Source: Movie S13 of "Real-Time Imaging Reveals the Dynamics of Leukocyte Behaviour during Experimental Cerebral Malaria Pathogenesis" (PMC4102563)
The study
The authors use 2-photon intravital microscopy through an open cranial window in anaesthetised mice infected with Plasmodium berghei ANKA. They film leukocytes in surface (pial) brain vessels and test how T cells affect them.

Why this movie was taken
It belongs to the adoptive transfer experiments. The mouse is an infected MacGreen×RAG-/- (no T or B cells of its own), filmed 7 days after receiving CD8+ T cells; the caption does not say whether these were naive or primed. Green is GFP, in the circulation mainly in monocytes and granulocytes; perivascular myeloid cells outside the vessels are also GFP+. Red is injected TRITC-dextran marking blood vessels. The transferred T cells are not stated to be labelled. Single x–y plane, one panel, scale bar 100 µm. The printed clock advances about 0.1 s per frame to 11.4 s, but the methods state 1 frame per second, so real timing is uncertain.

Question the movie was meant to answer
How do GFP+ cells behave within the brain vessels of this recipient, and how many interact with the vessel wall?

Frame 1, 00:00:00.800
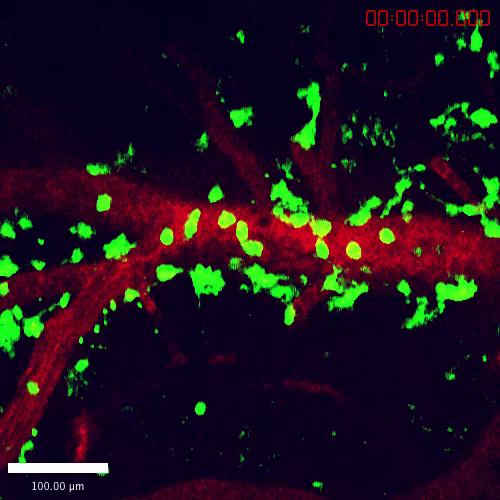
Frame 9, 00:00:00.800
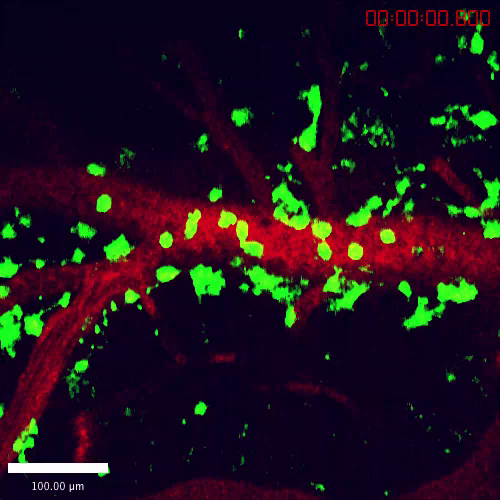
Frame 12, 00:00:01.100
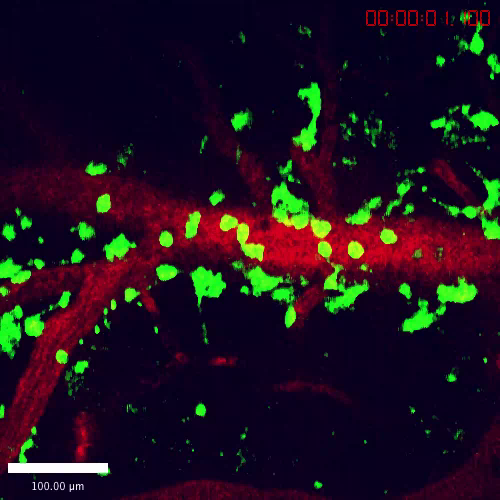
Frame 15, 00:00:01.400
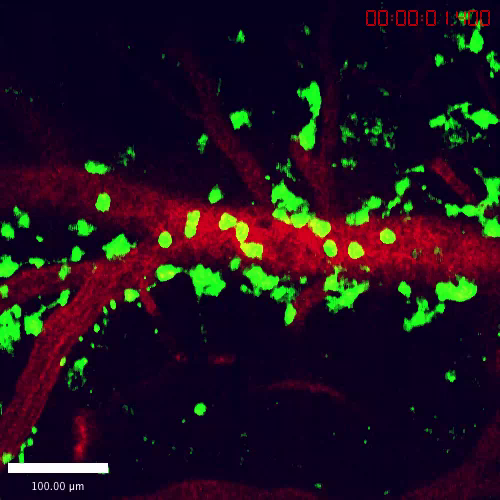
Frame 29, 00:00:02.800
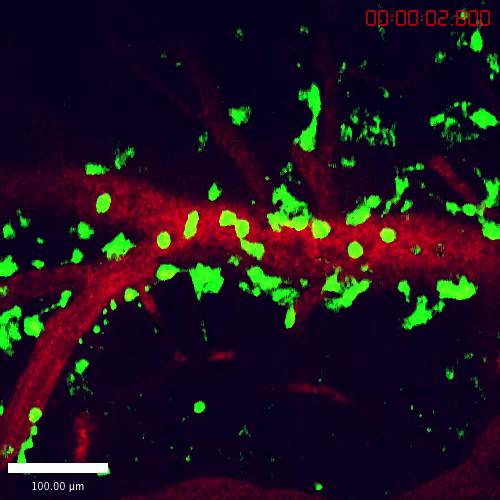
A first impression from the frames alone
A fixed, round dextran-excluding spot sits at the mouth of the feeding tributary, beside the site where leukocytes tether. Seen: a compact dark spot, roughly 8-10 µm across, stays in one place in most sampled frames from start to end, while the surrounding red-cell mottling changes from frame to frame. It carries no GFP and excludes TRITC-dextran. New GFP repeatedly appears immediately downstream of it, at the cluster's upstream edge. Known: cells exclude plasma dextran, the transferred CD8+ T cells are not stated to be labelled, and a lymphocyte is about this size. Inference: it may be an unlabelled adherent cell, possibly a transferred CD8+ T cell, or a sequestered parasitised cell or platelet aggregate, seen as a negative shadow. It could then help capture GFP+ cells. Alternatives are the tissue ridge between the two vessels seen end-on, undyed structure at the ostium, or a shadow from an object above. The notes treat the T cells as invisible; this is the one place where the frames may show one indirectly.

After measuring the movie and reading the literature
A fixed dark spot inside an inflamed vessel
One small round object with no green signal sits still in the blood of one inflamed brain vein, at a side-branch mouth, and green immune cells come up against it; it may be a stuck unlabelled blood cell, but this single-plane movie cannot say which kind, nor rule out a bit of vessel wall.

The movie shows a malaria-infected mouse with no lymphocytes of its own that received CD8+ T cells. Only myeloid cells are green; plasma is red. Does a dark spot at a tributary mouth reveal an otherwise invisible cell? The tests that would decide this, a z-stack and a T-cell label, cannot be run here, so its identity stays open.

The spot itself is real. In 115 of 115 frames its core is darker than its surroundings (median ratio 0.44, never above 0.70); 0 of 600 other lumen positions had a median below 0.92. It shifts less than a pixel and has essentially no green signal. Dye surrounds it, but more faintly toward the wall, and at higher thresholds the dark area joins the tissue outside. Two other fixed voids carry weak GFP, and suggest how an adherent cell looks in this channel.

Its size needs correcting. It is about 9 pixels wide: 9 um by the movie's bar, but about 5.5 um by Methods and by Fig. 5C, which shows this field with a 60 um bar. That is small for an activated T cell and admits red cells and platelet clumps.

Green cells come to its edge in four episodes, and one stays for about 20 frames. These were chosen by closeness; cells leave through a narrow mouth and also touch the neighbouring cluster. Capture is untested.

One arrested unlabelled blood cell is the leading reading (about 50%). Its support is modest: likeness to a dim-GFP void, slight fading in seven focus-shifted frames, matched by only one of two comparison voids, and green overlap in frames 71, 72 and 108, the first during a focus shift. A wall fold or pillar is a serious rival (about 30%): the spot lies near the flow divider and is as still as tissue, while 5 of 7 luminal monocytes moved 4-8 pixels.

A detector recovering at least 96% of inserted voids found no comparable spot in 0 of 5 other movies' averages, that is none, including the other CD8+ recipient. A few short-window hits there were not followed up.

The source passages and figures I opened neither mention nor mark it; Fig. S9 was not opened. Luminal CD8+ arrest in this model is published with labelled cells (PMC5131904), and unlabelled blood cells are known to look dark in plasma dye (PMC3486917; PMC8341626). What remains is one unidentified object of a familiar kind.

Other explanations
1) Flow-divider ridge, fold or transluminal pillar at the ostium (about 30%). For: about 22 px from the upstream corner of the tributary mouth drawn in Fig. 5C; joins extravascular dark tissue at thresholds of 105 and above; as still as perivascular cells (0.6 v 0.2-1.8 px, 3 cells), whereas 5 of 7 luminal GFP+ cells moved 4-8 px. Against: a dye rim remains; GFP overlap in 3 frames; 2 of 7 luminal GFP+ cells were equally still (0.4 and 1.3 px). 2) Platelet aggregate or arrested (infected) red cell (about 15%). For: about 5.5 um fits; platelet marginalisation is known in this disease. Against: luminal infected red cells were rare and transient (about 2/mm2, PMC4643016) and generally did not arrest (PMC3486917). 3) Shadow of an overlying object, or encoding artefact (about 5%). Against: round, sharp, contrast about 50 v 150, persistent; no overlying object visible. Monocyte capture by the spot: untested. Cells leaving this narrow mouth must pass within a few pixels, and the cell parked for about 20 frames also touches the cluster, so anatomy predicts the same proximity.

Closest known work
Nearest: PMC5131904 (opened): labelled parasite-specific CD8+ T cells arrest on or crawl slowly along the luminal brain endothelium in this model. Same disease and place; differs in using labelled cells, volumes and vessel masks. What is left as new: only one unlabelled fixed void at a venular ostium, with green cells coming up against it; its identity and any effect are untested. PMC4256476 (opened): antibody-labelled CD8+ T cells and other leukocytes arrested in cortical venules. PMC4643016 (opened): most T cells perivascular; luminal infected red cells rare and transient. PMC3486917 (opened): non-fluorescent blood cells exclude the plasma marker and appear as dark ovals or streaks in cerebral malaria vessels; same contrast, flowing cells. PMC8341626 (opened): negative-contrast intravital imaging; a stationary cell gives a vertical dark stripe in a line scan. PMC9128835 (opened): CD45.2 antibody label for brain leukocytes; no dark voids found in the passages read. PMC10706262 (not opened, search abstract only): transluminal pillars of 4 um or less in zebrafish.

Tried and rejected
Moving red-cell mottling or noise: rejected (0 of 600 lumen points match). Frame repeats and drift: none. Only fixed void in the vessel: rejected (3 in all, 1 GFP-negative). Cell versus tissue from creep: not decisive (2 of 7 luminal GFP+ cells also still), leaning slightly to tissue. Focus excursions: 7 frames, small effect, only 1 of 2 comparison voids agrees. Closed contour: holds only up to threshold 100, fails from 105. Recurrence: 0 of 5 movies with spike-in control; S12 window hits not followed up. Capture: contact measured, but no null for the ostium geometry was run, so untested. Shadow of bright GFP+ cells as size reference: failed, display bleed fills their red channel.

